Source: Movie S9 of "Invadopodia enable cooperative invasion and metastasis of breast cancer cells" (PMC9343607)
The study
The authors mix two isogenic mouse breast cancer lines, 4T1 (metastatic in mice) and 67NR (forms primary tumours but does not metastasize), in 3D spheroids, and follow how the cells position themselves and move in different surrounding matrices.

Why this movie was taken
It is part of a test of whether the matrix around the spheroid matters for 4T1 cell movement. The spheroid, made at 1 4T1-mScarlet cell to 50 67NR-GFP cells, is embedded in agarose, a non-adhesive matrix. Only 4T1-mScarlet is shown, in gray; 67NR-GFP cells are present but hidden. The orange line is the track of one 4T1 cell. The authors call the outer 30 µm of the spheroid the edge and the rest the core; this cell was classed by its starting position as core. Single panel, confocal, 10X objective. The clock is hh:mm, 00:00 to 44:00; filming began about 10 h after embedding. Frames were taken every 10 or 20 min (which is not stated for this movie). Scale bar 100 µm.

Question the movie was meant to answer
How do 4T1 cells move within a spheroid surrounded by a non-adhesive matrix, relative to its core and edge?

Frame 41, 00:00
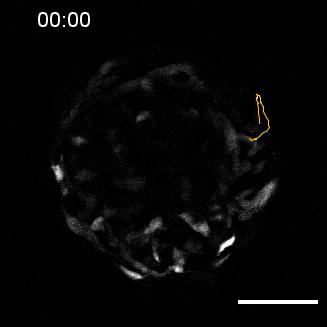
The system is a ball of tumour cells about 280 µm across, in which a minority of metastatic 4T1 cells lives among 67NR cells. The hidden 67NR cells presumably fill much of the dark interior, so the 4T1 cells should be crawling through a crowd of neighbours. Cells normally move by coupling actomyosin force to something they can grip: neighbours through cadherins, or matrix through integrins. Agarose offers no integrin ligands, so traction should come only from other cells and any matrix they have secreted themselves. The neighbours may not grip equally: in other work 4T1 cells carry E-cadherin, while 67NR cells lack it and carry N-cadherin instead [PMC11391819], so 4T1 cells probably hold each other better than they hold 67NR. If 4T1 cells need outside adhesion to reach or stay at the edge, agarose should disrupt that; if contacts or motility inside the spheroid suffice, it should not.

About 10 h after embedding, 4T1 cells already occupy both regions. Many at the rim are thin and stretched along the surface, forming broken arcs, while deeper cells are more compact or elongated at varied angles. None clearly invades the agarose. The dim centre does not prove 4T1 are scarce there, because scattering and focus weaken mScarlet signal at depth. The tracked cell's path is already drawn, looping at one flank, so it is not yet evidence of movement. Whether the rim cells migrated there or started there is also unknown.

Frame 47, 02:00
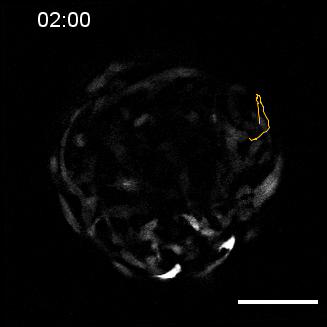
The 4T1 cells are actively remodelling their shapes against the spheroid surface without entering the agarose, so motility is running without outside adhesion. At the bottom rim, one cell spreads into a thin, ragged strip along the boundary by 00:40, then gathers into a compact, much brighter crescent by 01:20 and holds it. That extend-then-shorten sequence suggests protrusion followed by actomyosin contraction, probably gripping neighbours, with the agarose acting as a smooth wall that steers cells sideways. Contraction would concentrate mScarlet, though the cell may also have shifted into focus.

At the lower left, a compact cell just inside the rim thins into a curved strand, its outer end still near the surface, while the adjacent rim cell becomes a separate spindle. Several deeper cells in the upper left barely move, hinting that activity is greater near the edge, but two hours is short. Net displacements are small, and the tracked cell is too faint to follow confidently.

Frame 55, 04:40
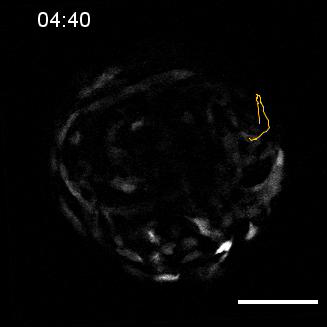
The rim 4T1 cells are cycling between spreading and rounding rather than travelling far. The bottom cell, which had gathered into a bright crescent, shortens into a compact body by 03:00, then flattens into a dimmer strip along the boundary by 04:40. This reversal fits repeated protrusion and actomyosin contraction, although drift through the focal plane could add to the dimming.

At the right flank, a broad rim cell stays on the surface, stretches further along it, and from about 03:20 an inward arm extends from its side, bordering a dark pocket probably filled by hidden 67NR cells. It may be gripping or squeezing around those neighbours, the only cellular footholds available, though a second overlapping 4T1 cell could supply the arm. Nearby, a faint rim cell becomes a bright wedge, by condensing or entering focus.

Deeper upper-left cells shift only about 10 µm, and none of the visible 4T1 cells enters the agarose. The tracked cell is still not clearly resolved, so core-to-edge movement remains untested.

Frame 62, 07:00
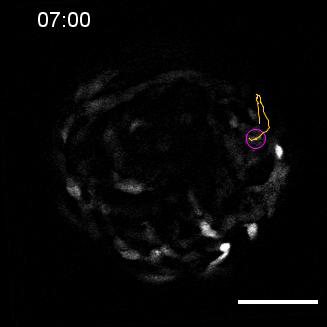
The tracked 4T1 cell begins to creep outward, though barely: its marker appears at 05:20 at the inner end of the track, roughly 35 µm from the surface, and advances only about 7 µm toward the rim by 07:00. Such slow progress suits a cell squeezing between adherent neighbours, but its mScarlet is so faint that I rely on the marker.

Rim cells change shape much more. On the right flank, the upper end of the stretched strip gathers into a bright, compact body by 06:00 and by 07:00 stands apart from the dim remainder, so what I earlier read as one broad cell was probably two. A thin left-rim strand likewise shortens into a spindle, consistent with contraction; rounding before mitosis is possible, but no division is visible.

At the lower right, a cell keeps its rounded body nearly in place while a curved tail becomes clearer along the surface. Nearby, a deeper cell appears to extend a process toward the core, probing inward unless this is a neighbour. None enters the agarose.

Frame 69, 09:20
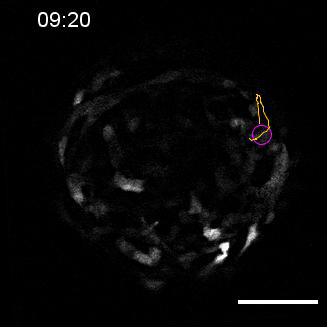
The 4T1 cells keep reshaping along the smooth agarose boundary, while the tracked cell moves outward in fits and starts. Its marker stays almost still until about 08:40, then advances roughly 8 µm toward the rim by 09:20. A pause followed by a step would suit a cell waiting for neighbours to yield or for a new grip to form, though its mScarlet remains too faint to show which.

At the lower-right rim, a compact cell sends out a pointed tail along the surface from 07:40 and becomes a spindle. Next to it, the curved cell's tail thickens, as if its contents were flowing along the edge. The deeper cell rounds up instead, and the supposed process beside it becomes a separate triangular body, so it was probably a neighbour rather than inward probing.

On the right flank, the bright compact cell dims within an hour, by relaxing or leaving focus, while the adjacent strip reaches farther along the surface. No cell visibly invades the agarose.

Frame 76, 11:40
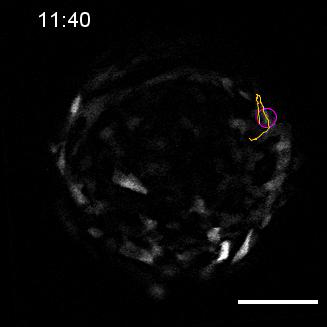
The tracked 4T1 cell has its most productive spell so far, reaching the outer zone and then turning along it. Its marker moves about 14 µm up and outward by 10:40, then another 12 µm roughly parallel to the surface by 11:40. That is about 11 µm/h, over twice its early pace, perhaps because neighbours yielded or rim cells offered a better grip. The turn fits agarose acting as a barrier that redirects the cell, though its mScarlet remains too faint to show how.

At the lower-right rim, the spindle cell becomes longer and thinner and its bright mass slides into the tail, so that tail probably leads. The neighbouring curved cell instead compacts while its tail dims, which weakens my idea that its contents were flowing along the edge. Two left-rim cells shift in the opposite rotational sense to the spindle, arguing against whole-spheroid rotation. In the core, one blocky cell sharpens into a wedge but barely travels.

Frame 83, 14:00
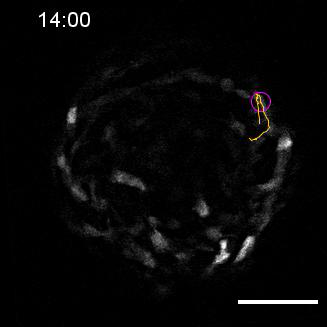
At the lower-right rim a 4T1 cell probably divides, so the surface layer may be gaining cells by proliferation as well as migration. The spindle cell shortens into a bright oval by 12:40, becomes two rounded lobes in line along the surface by 13:00, keeps a waist at 13:20, then elongates again as one band by 14:00. Rounding followed by a waist within 20 minutes suits mitosis and cytokinesis, but without a DNA marker or clearly separate daughters, contraction or squeezing could explain it. Its rounding in place weakens my claim that its tail was leading migration. The curved neighbour also develops a waist, though without first rounding.

The tracked cell's marker continues along the rim, about 21 µm overall, in steps near 12:00 and 13:40 separated by near-stasis. That repeats the earlier stop-and-go, as if grips on neighbours form and slip. A left-rim cell shortens and slides about 14 µm in the same rotational sense, while the right-flank strip and core wedge hardly travel, so cells move individually. None visibly invades the agarose.

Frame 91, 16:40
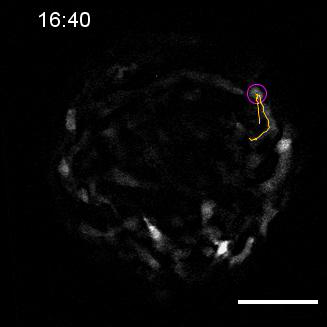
The tracked 4T1 cell settles into the edge layer: its marker slips back slightly at 14:20, steps about 7 µm along the rim by 15:00, then only creeps, for about 11 µm net, staying roughly 15 µm from the surface. A rounded mScarlet body now clearly fills the marker, next to the end of an upper-rim strip. Contact with that cell may be slowing it, though direct adhesion cannot be seen.

At the lower right, the suspected dividing cell remains a single band and bends into a thinner crescent along the surface. No daughters can be resolved, so the division stays unproven, although two daughters lying end to end would look the same. The neighbour's two lobes merge by about 15:00; it becomes compact and bright with short pointed projections by 16:20, suggesting contraction while still gripping neighbours.

Not all activity is outward. Inside the lower-left rim, a cell extends a tapered tip toward the core and its bright body shifts roughly 10 µm inward. A deeper cell rounds by 15:40 then stretches again almost in place, so rounding alone does not indicate mitosis.

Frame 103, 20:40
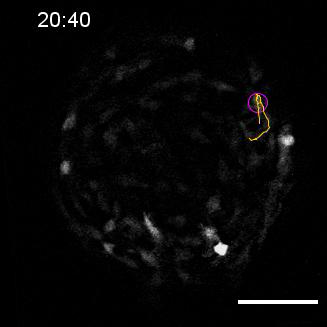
The tracked 4T1 cell now loses ground along the rim: after holding still until 17:20, it backs up about 11 µm over three hours, with a pause until about 19:20. The movement is almost parallel to the surface; the cell stays roughly 15 µm from it, so it retreats within the edge layer rather than leaving it. Its grip on neighbours may be yielding, or they may be pushing it. A faint 4T1 signal appears outside it, so it is not necessarily the outermost cell there.

At the lower right, the bright cell loses its pointed projections and rounds up almost in place, as retraction with cortical contraction would do; no division is visible. Just inside, a hooked strand links it to a deeper compact body at 17:20–18:00, then resolves into two bodies by 18:40, through retraction or separation of overlapping cells.

The right-flank strips straighten into a thin line along the agarose as their inward bulge disappears. The lower-left spindle extends its inward tip by 18:00, then retracts it, suggesting probing without sustained inward migration.

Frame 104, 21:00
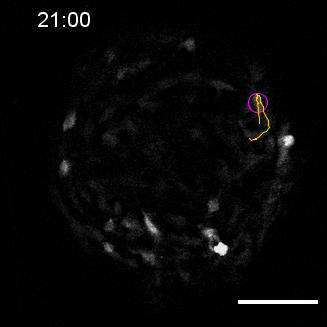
Over these 20 minutes the 4T1 cells mostly hold position, and the tracked cell pauses: its marker does not measurably move, so its backward drift has stopped for now. This fits its stop-and-go pattern, but one interval cannot show whether its grip on neighbours has recovered or whether the push on it has eased.

The clearest change is at the lower right, where the bright rounded cell stays in place but its outline becomes more lobed. Faint mScarlet strands now run between it and the deeper neighbour on both sides of a dark gap about 7 µm wide. The two cells may be extending processes around part of a hidden 67NR cell, keeping or renewing contact after the separation I described. Overlap in depth could look the same, and there is no sign of division.

The elongated cell inside the lower rim and the right-flank cells barely move, and no cell visibly enters the agarose.

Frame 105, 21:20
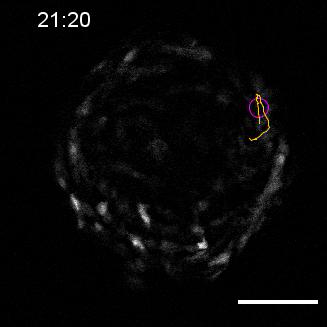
The whole spheroid is probably jolted and turned in its agarose pocket by something outside it, so most of the displacement here is passive carriage rather than 4T1 migration. Cells around the rim shift together in one rotational sense: left-rim cells toward the top, top cells toward the right flank, right-flank cells downward, and lower cells leftward. The turn is roughly 8–12° and many cells move about 15–30 µm in one 20-minute step, several times the tracked cell's fastest pace. Collective rotation occurs in other epithelial systems, but a second agarose spheroid in the same study also jumps in this same clock interval, by about 3°, which points to a disturbance of the sample or stage, perhaps with a break in filming. Agarose offers no integrin grip, so it would not anchor the spheroid.

Extra rim cells and arcs also appear, suggesting a tilt or new focal depth; the dimming of the bright lower-right cell and loss of its paired strands therefore cannot be read as contraction or broken contacts. The tracked marker slips about 6.5 µm back along its path, but the rounded mScarlet body that filled it is no longer inside, so the cell's own position is uncertain here. My earlier case against whole-spheroid rotation does not hold for this interval.

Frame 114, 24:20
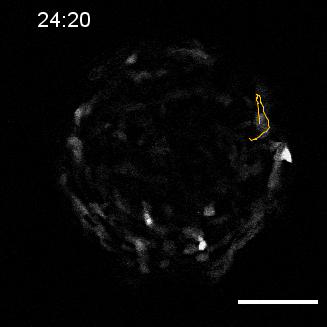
The tracked 4T1 cell ends up farther back along its path, but the jolt probably carried it much of the way. Its marker travels about 20 µm between 21:20 and 22:20 in a straight line, in even steps of 6–7 µm, and contains no distinct mScarlet body until about 22:00, when one appears close to where the marker stops. Even steps across an empty stretch look like a path bridged between two sightings, and right-flank neighbours had just been displaced 20–25 µm in the same sense. Crawling or pushing by 67NR cells could add to it but cannot be separated. The track stops at 22:20, roughly 22 µm from its start and about 17–20 µm from the visible surface, shallower than the 32–35 µm where it began, so the outward gain is partly kept. A mScarlet body remains there, but its identity is no longer followed.

On the right flank, a rim cell brightens and pokes a roughly 10 µm tip toward the agarose by 22:20, withdraws it and rounds by 23:40, then becomes a pointed wedge again by 24:20. Brief protrusion and contraction without sustained grip would suit a non-adhesive boundary, though early extrusion or death is possible. The strip below it thins into separate segments by 24:20.

The bright lower-right cell again curves around a dark gap toward its neighbour, suggesting their contact had only left focus.

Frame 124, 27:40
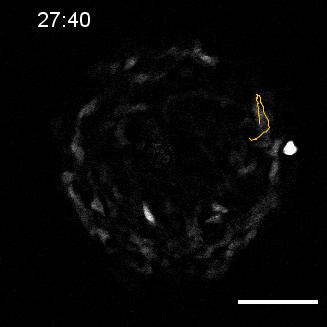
The right-flank 4T1 cell is probably being shed from the spheroid, not invading. By 25:20 its bright body swings its point outward while its base still touches the rim strip. It then retracts the point, and the contact gives way between about 26:20 and 27:40, when it is a smooth ball about 16 µm across, with a thin dark gap to the strip. Its centre moves only about 10 µm through all this. Losing its grip on neighbours while agarose offers no new one would leave cortical tension to round it. That favours the extrusion I raised earlier over a protrusion cycle, although dying or mitotic rounding would look similar and hidden 67NR cells could still touch it.

At the lower right, the bright cell loses its intense spot by 25:00, leaving a dim hook that becomes diffuse, through death, spreading or leaving focus. Deeper in, a compact cell elongates and draws alongside a fainter neighbour until the two lie as paired wedges; both were present beforehand, so this is not division. Other rim cells only reshape in place. The tracked cell's path adds nothing new.

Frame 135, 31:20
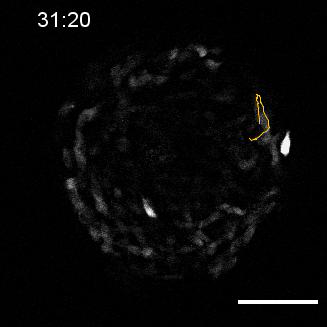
The right-flank 4T1 cell is alive and repolarising against the spheroid, so my reading of it as being shed, or possibly dying, was premature. It stays a smooth ball until 29:00, shifts a few µm inward by 29:20 and sharpens at one end, and from then until about 30:40 its inner end abuts the neighbouring rim strip, closing the dark gap. By 31:20 it is a spindle about 27 µm long lying parallel to that strip, with a narrow gap returning. Renewed protrusion probably follows this regained contact with surface cells, perhaps hidden 67NR as well, and the agarose still steers it sideways, though at this resolution touching outlines do not prove adhesion.

At the lower right, the paired wedges draw together by 28:20. From 29:20 the upper cell sends a thin process toward the rim, thickening into an arm by 31:20, while the lower one thins the opposite way. With deeper neighbours they border a dark pocket, probably 67NR cells they are threading around, though overlap in depth could contribute.

Inside the left rim, a wedge stretches into a spindle along the surface. The bright core spindle hardly travels, and the tracked path adds nothing.

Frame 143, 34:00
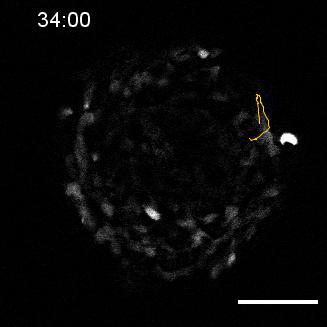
The right-flank 4T1 cell remains motile but gains little ground, as expected if its force meets too little grip. Its spindle shortens by 31:40 and touches the rim strip again at 32:00–32:40 while its far end points outward; the contact then fails, and it folds into a crescent by 34:00 with the gap reopened, a net shift of only about 9 µm. Contact with surface cells therefore comes and goes, and does not anchor it. In other work 4T1 cells also break and re-form contacts continually [PMC11391819]. The nearby rim strip shortens. The crescent's hollow might cup a hidden 67NR cell; it has not clearly invaded the agarose.

At the lower right, the cells bordering the dark pocket let go of that arrangement: the arm loses its inner end by about 32:20, and by 33:40 its owner and the former lower partner are separate compact bodies. Retraction fits, though loss of focus could contribute. A continuous strand forms just inside the rim, perhaps from several cells aligning.

The core spindle withdraws its tapered end after 33:00 and compacts, shifting only about 5 µm, mostly sideways: contraction with little travel. The tracked path adds nothing.

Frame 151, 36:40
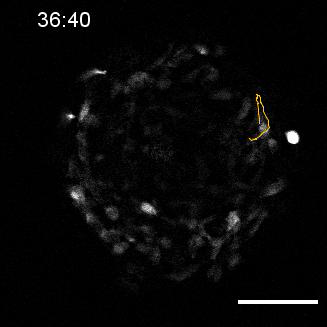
The right-flank 4T1 cell again tries to polarise, fails and rounds up, which suits a cell that can generate force but has lost most of its grip. Its crescent fills out by 35:00, points briefly along the surface until 35:40, then becomes a smooth ball by 36:20. It ends only about 5 µm farther out, but its gap to the nearest visible 4T1 cell widens, partly because the rim strip splits into two compact bodies. This revives the shedding idea, although hidden 67NR cells may still tether it.

The upper-left rim looks better gripped: an outlying cell extends a thin process that seems to reach its rim neighbour around 35:40–36:20. Nearby, a faint cell brightens into a tapered spindle along the surface, by elongating or entering focus.

At the lower right, the strand reorganises into a branched junction while a spindle thins, again framing a dark pocket, presumably of 67NR cells. The bright core cell drifts about 8 µm, sideways and slightly inward, undoing its outward shift.

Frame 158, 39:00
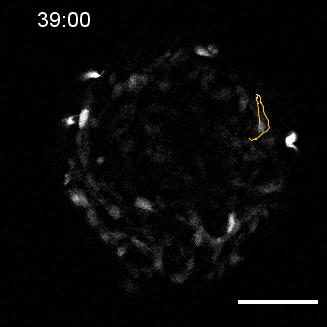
The right-flank 4T1 cell still has a working cytoskeleton, but its force is not carrying it anywhere. Its smooth ball lengthens by 37:00, becomes notched by about 38:00 and ends as a bean with a short outward-pointing tail, only about 4 µm from where it began. Repeated protrusion or blebbing without grip fits this; early death is possible, but its recoveries after earlier rounding argue against it.

At the lower right, 4T1 cells with neighbours to hold reorganise together. Around 37:00 they almost enclose the dark pocket; by 38:00 the inner strand is lost and the bright cell thins along the pocket's side, leaving an open cup about 35–40 µm wide. Hidden 67NR cells may be pushing it open, or the inner contact may have retracted or left focus.

The bright core cell stretches and moves about 7 µm, mostly after 37:20 and mostly sideways at a nearly constant depth of 70–75 µm, so this cell is not heading for the edge. Upper-left and top rim cells brighten together, more likely from focus than shared contraction.

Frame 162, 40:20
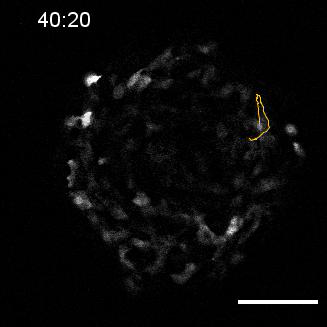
The isolated right-flank 4T1 cell splits in two, by division or by fragmentation. It lengthens and narrows at a waist by 39:20, forms two lobes by 39:40 and parts completely by 40:00, leaving a rounded body about 14 µm across and a thinner, pointed one, about 24 µm apart by 40:20. The notch I attributed to gripless protrusion may therefore have been an early furrow after mitotic rounding. The pieces differ in shape but share the mScarlet almost evenly, about 55 to 45, as daughters would. However, the notch dates from about 38:00, slow for cytokinesis, and the sharp dimming of both pieces also suits a detached cell breaking up in death; without a DNA marker I cannot choose.

At the lower-left rim, a compact cell stretches into an arc, and with its neighbours nearly encircles a dark pocket about 30 µm wide, repeating the lower-right pattern and probably wrapping hidden 67NR cells. The lower-right cup persists as its bright cell broadens. The bright core cell compacts and shifts about 6 µm farther sideways. The tracked path adds nothing.

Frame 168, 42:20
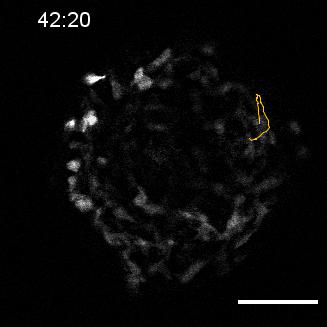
The two bodies from the isolated right-flank 4T1 cell do not behave like working daughters, which makes death likely, whether the split was fragmentation or a division. Both fade several-fold, the lower one fastest and the upper one levelling off after about 41:40; they drift a few µm outward and end about 32 µm apart, without spreading or re-forming contact. Loss of focus could still explain the fading.

Cells on the left rim are reshaping their contacts. The bridge between the outlying cell and its bright neighbour is lost by 41:20. The outlying cell then compacts and brightens, while the neighbour rounds until 42:00 and turns lobed by 42:20, as release followed by cortical contraction would produce. Below them, a knobbly strip resolves into two rounded bodies. By contrast, the upper-left outlier extends its pointed tip about 6 µm along the surface, probably probing for a neighbour.

At the lower left, the ring opens by 41:20 and its outer arc straightens, so the wrapping I proposed was brief at best. The lower-right cup persists as its bright cell thins and dims. The core cell sends a tip inward but barely travels.

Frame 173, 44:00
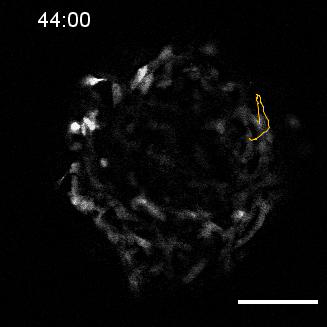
The 4T1 cells end the movie still motile, retracting and reorienting along the spheroid surface rather than entering the agarose. The core cell withdraws its inward tip after 43:00 and becomes an oblique spindle about 35 µm long, so that protrusion was again probing rather than travel. At the upper-left rim, a two-lobed body resolves by 43:40 into two side-by-side spindles slanting along the boundary, probably overlapping neighbours elongating, though late division is possible.

On the left rim, the outlying cell rounds up and draws about 6 µm back toward its lobed neighbour, suggesting it is still tethered. Below it, a thin process about 15 µm long points outward from 43:00, but no cell body follows; it could also be debris.

The lower-right cup weakens as its bright cell compacts. The lower right-flank fragment nearly vanishes, while the upper one persists as a faint spot that brightens briefly at 43:20, so drift through focus contributes and death is likely but not shown. With one core-origin track ending at 22:20, the movie shows that outward movement and retreat along the rim are possible in agarose, but its inward return coincides with the jolt, and one track cannot show whether cells prefer the edge.

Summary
4T1 cells move inside the spheroid while surrounded by agarose, which offers no integrin ligands, so traction probably comes from neighbours and any matrix the cells secrete. Both rim and interior hold 4T1 cells from 00:00. Rim cells lengthen, bend and round along the boundary, and deeper cells reshape with little travel; none clearly invades the agarose.

The tracked core cell creeps outward from 05:20, starting about 32–35 µm deep, speeds up and turns along the rim by 11:40, and climbs until about 16:40, roughly 15 µm from the surface. It then slides back about 11 µm along the rim by 20:40. At 21:20 the whole spheroid is jolted and turned by about 8–12°, carrying many cells passively; the tracked marker shifts about 26 µm back between 21:00 and 22:20, mostly without a visible cell inside it, and the track ends.

From 24:20 a right-flank 4T1 cell works loose, with the gap open by 27:40. It regains contact briefly, cycles between rounding and polarising without getting far, splits by 40:00 and fades, probably dying. At 44:00 other 4T1 cells remain motile, many aligned along the surface.

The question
The movie answers partly. One core-origin 4T1 cell reaches the outer zone without an adhesive matrix (05:20–11:40), travels along it (to about 16:40), then backs up within it (17:20–20:40). So arrival at the edge does not need adhesion to the surroundings. The authors present this track as a cell reaching then leaving the edge. Here its inward leg (21:00–22:20) coincides with the jolt and it ends about 17–20 µm from the visible surface, so active departure is not shown by these frames. Firmer support for inward movement comes from another agarose spheroid in the same study (Movie S8), where two tracked edge cells end about 25 and 35 µm nearer the centre by 21:00, before the jolt. This hints that agarose fails to hold cells at the edge. Rim cells nevertheless persist throughout, and another core cell wanders mostly sideways (34:00–40:20).

One faint track, followed mainly by its marker, cannot establish a preference. That needs many core and edge tracks, corrected for spheroid rotation and compared with an adhesive matrix.

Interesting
The detached right-flank cell (24:20–40:00) repeatedly polarises and rounds, touches the rim again at 29:20–30:40 and 32:00–32:40, but gains little ground, then splits into two nearly equal parts that fade. This could be lost traction followed by anchorage-related death, or a division whose daughters leave focus or die. I am fairly sure of the poor travel, less sure of death. A caspase reporter, a nuclear label and the visible 67NR channel would test it.

The rim shifts together at 21:20 by about 15–30 µm, and a second agarose spheroid jumps in the same interval. An outside disturbance is therefore the likely cause, with non-adhesive agarose letting the spheroid slip, so raw tracks crossing 21:20 mix carriage with migration. I am confident of the shift and fairly confident that the spheroid's own cells did not drive it. Beads in the agarose and tracked 67NR nuclei would allow correction.

4T1 cells transiently frame dark pockets (lower right, 36:40–42:20; lower left, 40:20). They may thread around groups of 67NR cells. In other work 4T1 cells carry E-cadherin while 67NR cells carry N-cadherin and no E-cadherin [PMC11391819], so 4T1 cells could hold together and part from 67NR. Confidence is low because overlap in depth could mimic this. Two-channel 3D imaging and cadherin perturbation would test it.

